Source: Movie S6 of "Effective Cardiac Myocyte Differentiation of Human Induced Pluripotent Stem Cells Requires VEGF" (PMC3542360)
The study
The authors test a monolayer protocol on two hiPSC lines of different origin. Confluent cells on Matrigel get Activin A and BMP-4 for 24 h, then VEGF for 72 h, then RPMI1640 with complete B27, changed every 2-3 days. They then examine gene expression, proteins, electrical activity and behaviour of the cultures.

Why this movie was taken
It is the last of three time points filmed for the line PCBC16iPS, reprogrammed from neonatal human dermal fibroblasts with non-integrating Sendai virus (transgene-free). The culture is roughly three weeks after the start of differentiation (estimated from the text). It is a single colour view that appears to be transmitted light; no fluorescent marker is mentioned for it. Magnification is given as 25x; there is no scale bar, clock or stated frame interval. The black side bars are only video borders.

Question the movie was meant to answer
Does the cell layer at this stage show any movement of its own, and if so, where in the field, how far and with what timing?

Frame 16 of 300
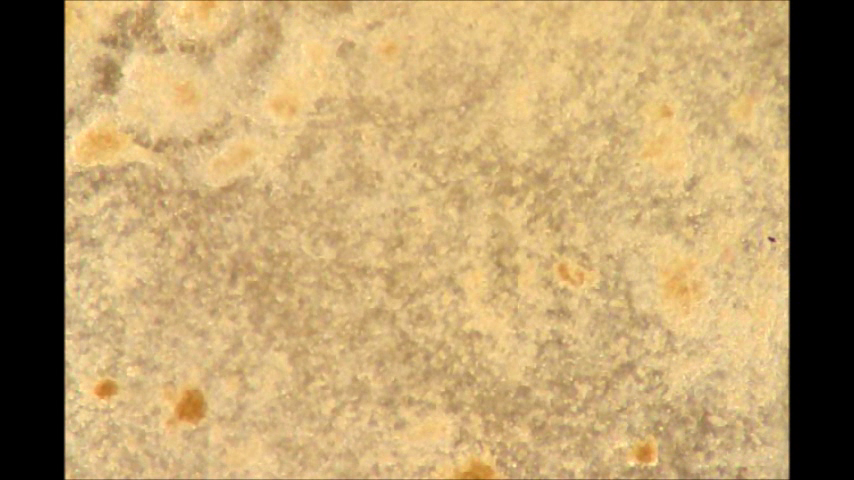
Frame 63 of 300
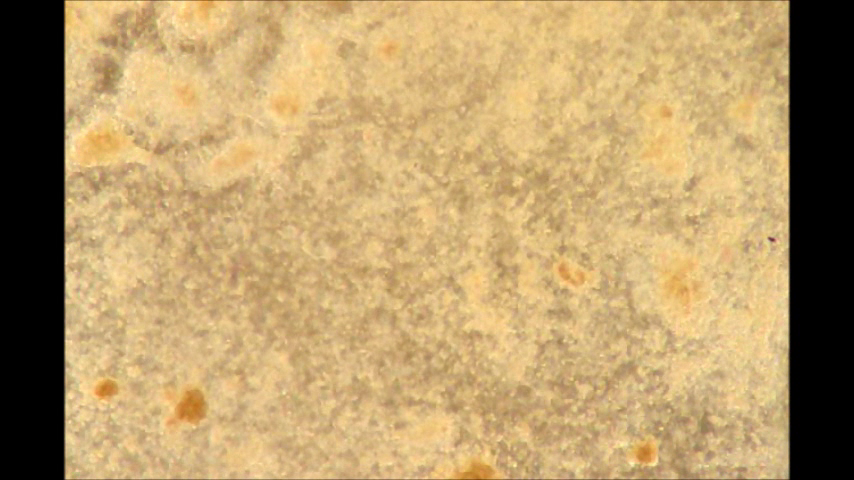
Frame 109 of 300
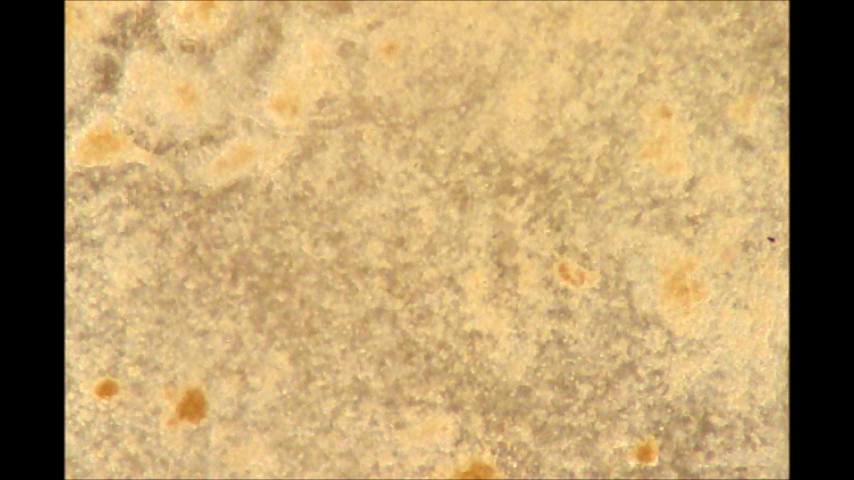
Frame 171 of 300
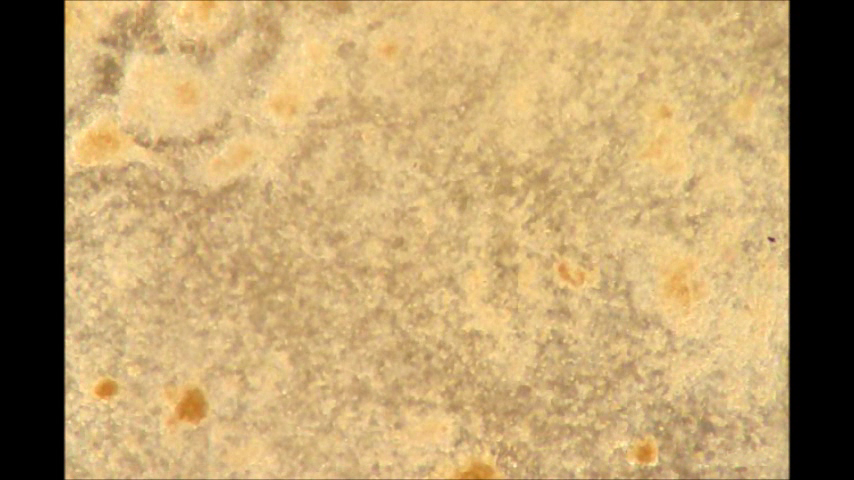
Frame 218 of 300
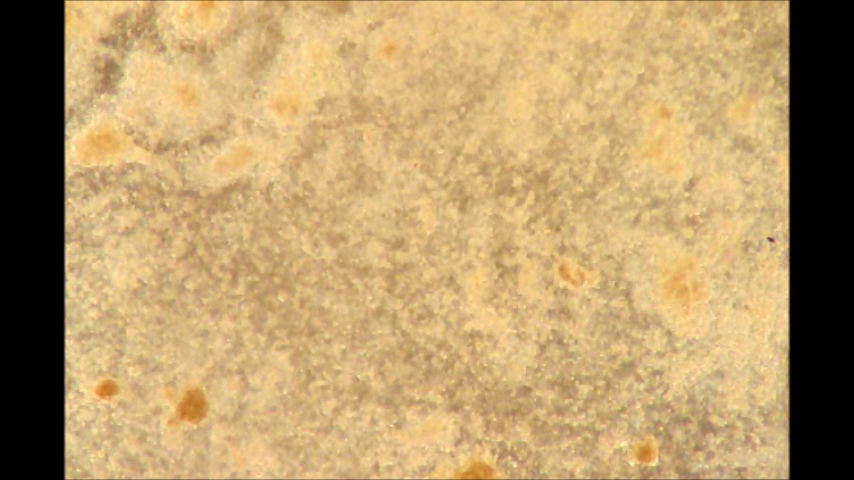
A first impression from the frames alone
Mound contracts only on some sheet beats, at intervals of about 4, 6, 4 and 4 beats. Seen: the mound starts to contract near frames 14, 75, 168, 231 and 294, so its intervals are about 61, 93, 63 and 63 frames, while the sheet beats about every 15.6 frames without a skip. The intervals are close to 4, 6, 4 and 4 beats, all even, and the long one is about one and a half times the others. Inference: a free-running pacemaker of about 62 frames should have contracted the mound near frames 137 and 199, but contractions fell at 168 and 231 instead, half a mound cycle later. This weakens the simple slow-pacemaker reading. It suggests intermittent conduction from the sheet, or a mound pacemaker that the sheet can reset. If the even counts are real, a hidden two-beat alternation at the entry to the mound could gate it, so that the mound can respond only on alternate beats and fails on some of those. Four intervals may be even by chance.

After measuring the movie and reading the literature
Heart-cell mound answers only some sheet beats
In one movie a mound of lab-grown human heart cells contracted fully on 5 of 19 beats of the surrounding sheet, near the same moment of the sheet's cycle each time, and an earlier movie of the same cell line shows a similar mound skipping odd numbers of beats.

The test that would settle the mechanism, voltage or calcium imaging while pacing the sheet, cannot be run on these films. What follows is about timing.

In Movie S6 the sheet beats every 15.6 frames without a miss, as a wave from lower left towards upper right. After sheet-locked motion is removed, the mounded corner contracts on 5 of 19 beats, each time to nearly the same size; the other 14 reach at most 3.4% of that. Four of those 14 fall while the mound is still relaxing and could hide a small response. The corner moves as a unit and the motion fades into the sheet. The first reader's onsets and counts of 4, 6, 4 and 4 are right, and survive removal of repeated frames (3.91, 5.98, 4.03, 4.05).

Does the sheet influence the timing? Probably. The five onsets fall within 11% of a cycle (p about 0.001). In S5, the day-6 film of the same line, a similar corner fires on 4 of 18 scored beats, within 5% of a cycle (p about 0.0005), 2.99, 4.97 and 4.99 beats apart. The tests were chosen after seeing the data, but the two films agree: 7 of 7 intervals are near whole numbers.

S5 also speaks against the bolder claim. Its counts are odd, so even counts are not a rule in this line. Neither sheet nor quiet mound alternates in S6, and four even counts arise by chance once in sixteen. Because the two corners may be different structures, a gate peculiar to S6 is unlikely rather than impossible.

Two explanations remain close to level. Most sheet impulses may fail to enter the mound, or a slow mound oscillator may be reset by the sheet. The lag of 0.6-0.7 beat is long for conduction, scatters by about two frames in S6 and differs between films, which keeps resetting alive. A mechanical trigger is untested. S5's mound stays contracted longer than one sheet beat, so it could hardly follow 1:1, but that alone does not explain skipping three to six. The sheet shows no detectable change when the mound fires.

The behaviour is not general: S2 and S4 show no such region, S1 is unreadable, and a patch in S3 looks independent.

The paper describes contracting sheets and functional coupling, not regional skipping; Figs 3, 5 and 7 do not show it. The nearest paper opened, PMC12900431, shows locking of hiPSC spheroids to imposed stimuli. A 1999 paper on propagation failure, known to me here by title only, may be closer. This is a clean, apparently undescribed example of known behaviour.

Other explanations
(1) Independent slow or irregular corner pacemaker, about 7%. For: few events, post hoc test, slow single-cell rhythms in Fig 7C, an independent-looking patch in S3. Against: p=0.0009 (S6) and 0.0004 (S5) under a jittery free pacemaker. (2) Slow corner oscillator reset or locked by the sheet, about 40%. For: intervals near 4, long lag, N:M locking of stimulated hiPSC-CM spheroids (PMC12900431). Against: nothing decisive; not separable from block here. (3) Mechanical trigger by the sheet's tug or release, about 8%. For: onset is late in the sheet's mechanical cycle and the corner is pulled passively each beat. Against: no test available. (4) Hidden two-beat gate, even counts only, about 3%. For: 4, 6, 4, 4 in S6. Against: S5 counts 2.99, 4.97, 4.99; no half-frequency component in quiet frames; chance of four even is 1/16. S5 is another day and perhaps another structure, so a day-11-only gate is not formally excluded. (5) Artefact, under 1%: motion is local, five similar waveforms, blank control, survives removal of repeated frames.

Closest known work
Nearest opened: PMC12900431 (passages), hiPSC-CM spheroids under periodic stimulation show phase resetting and N:M locking, with a parasystole model including conduction delay. Same: cell type and locking dynamics. Left as new: a mound inside its own unstimulated culture, timed by the sheet around it, with variable skips. PMC8178324 (passages): two joined hES-CM clusters synchronise to one slower rhythm; 1:1 rather than skipping. It cites Igelmund 1999, 'Action potential propagation failures in long-term recordings from embryonic stem cell-derived cardiomyocytes in tissue culture'; only the title was seen, and it may already cover block of this kind. PMC7523067 (passages): hESC-CM grafts either 1:1 coupled or uncoupled in injured hearts, with functional block discussed. PMC4700458 (word search): action-potential variability in hESC-CM clusters; no block or alternans found by the terms used.

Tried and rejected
Even-count/alternans gate: against it S5 and quiet-frame spectra. The half-frequency peak beside the corner and 5.5% lower-left 'alternans' in a check were dropped: the first includes the mound events, the second equals the bias of averaging an odd number of beats. Partial mound contractions: none above 3.4% of full size, but windows just after a contraction are insensitive. Effect of the mound on the sheet: intervals containing or following an event (15.25-15.96 frames) versus others (15.56 +/- 0.17) show no consistent shift. Wenckebach lengthening cannot be tested because skipped beats leave no mark. S3 patch: steady 40-44 frames while the centre's intervals vary 21-31, so it argues against a general locking rule. S5's first event is cut off by the movie start and left out.

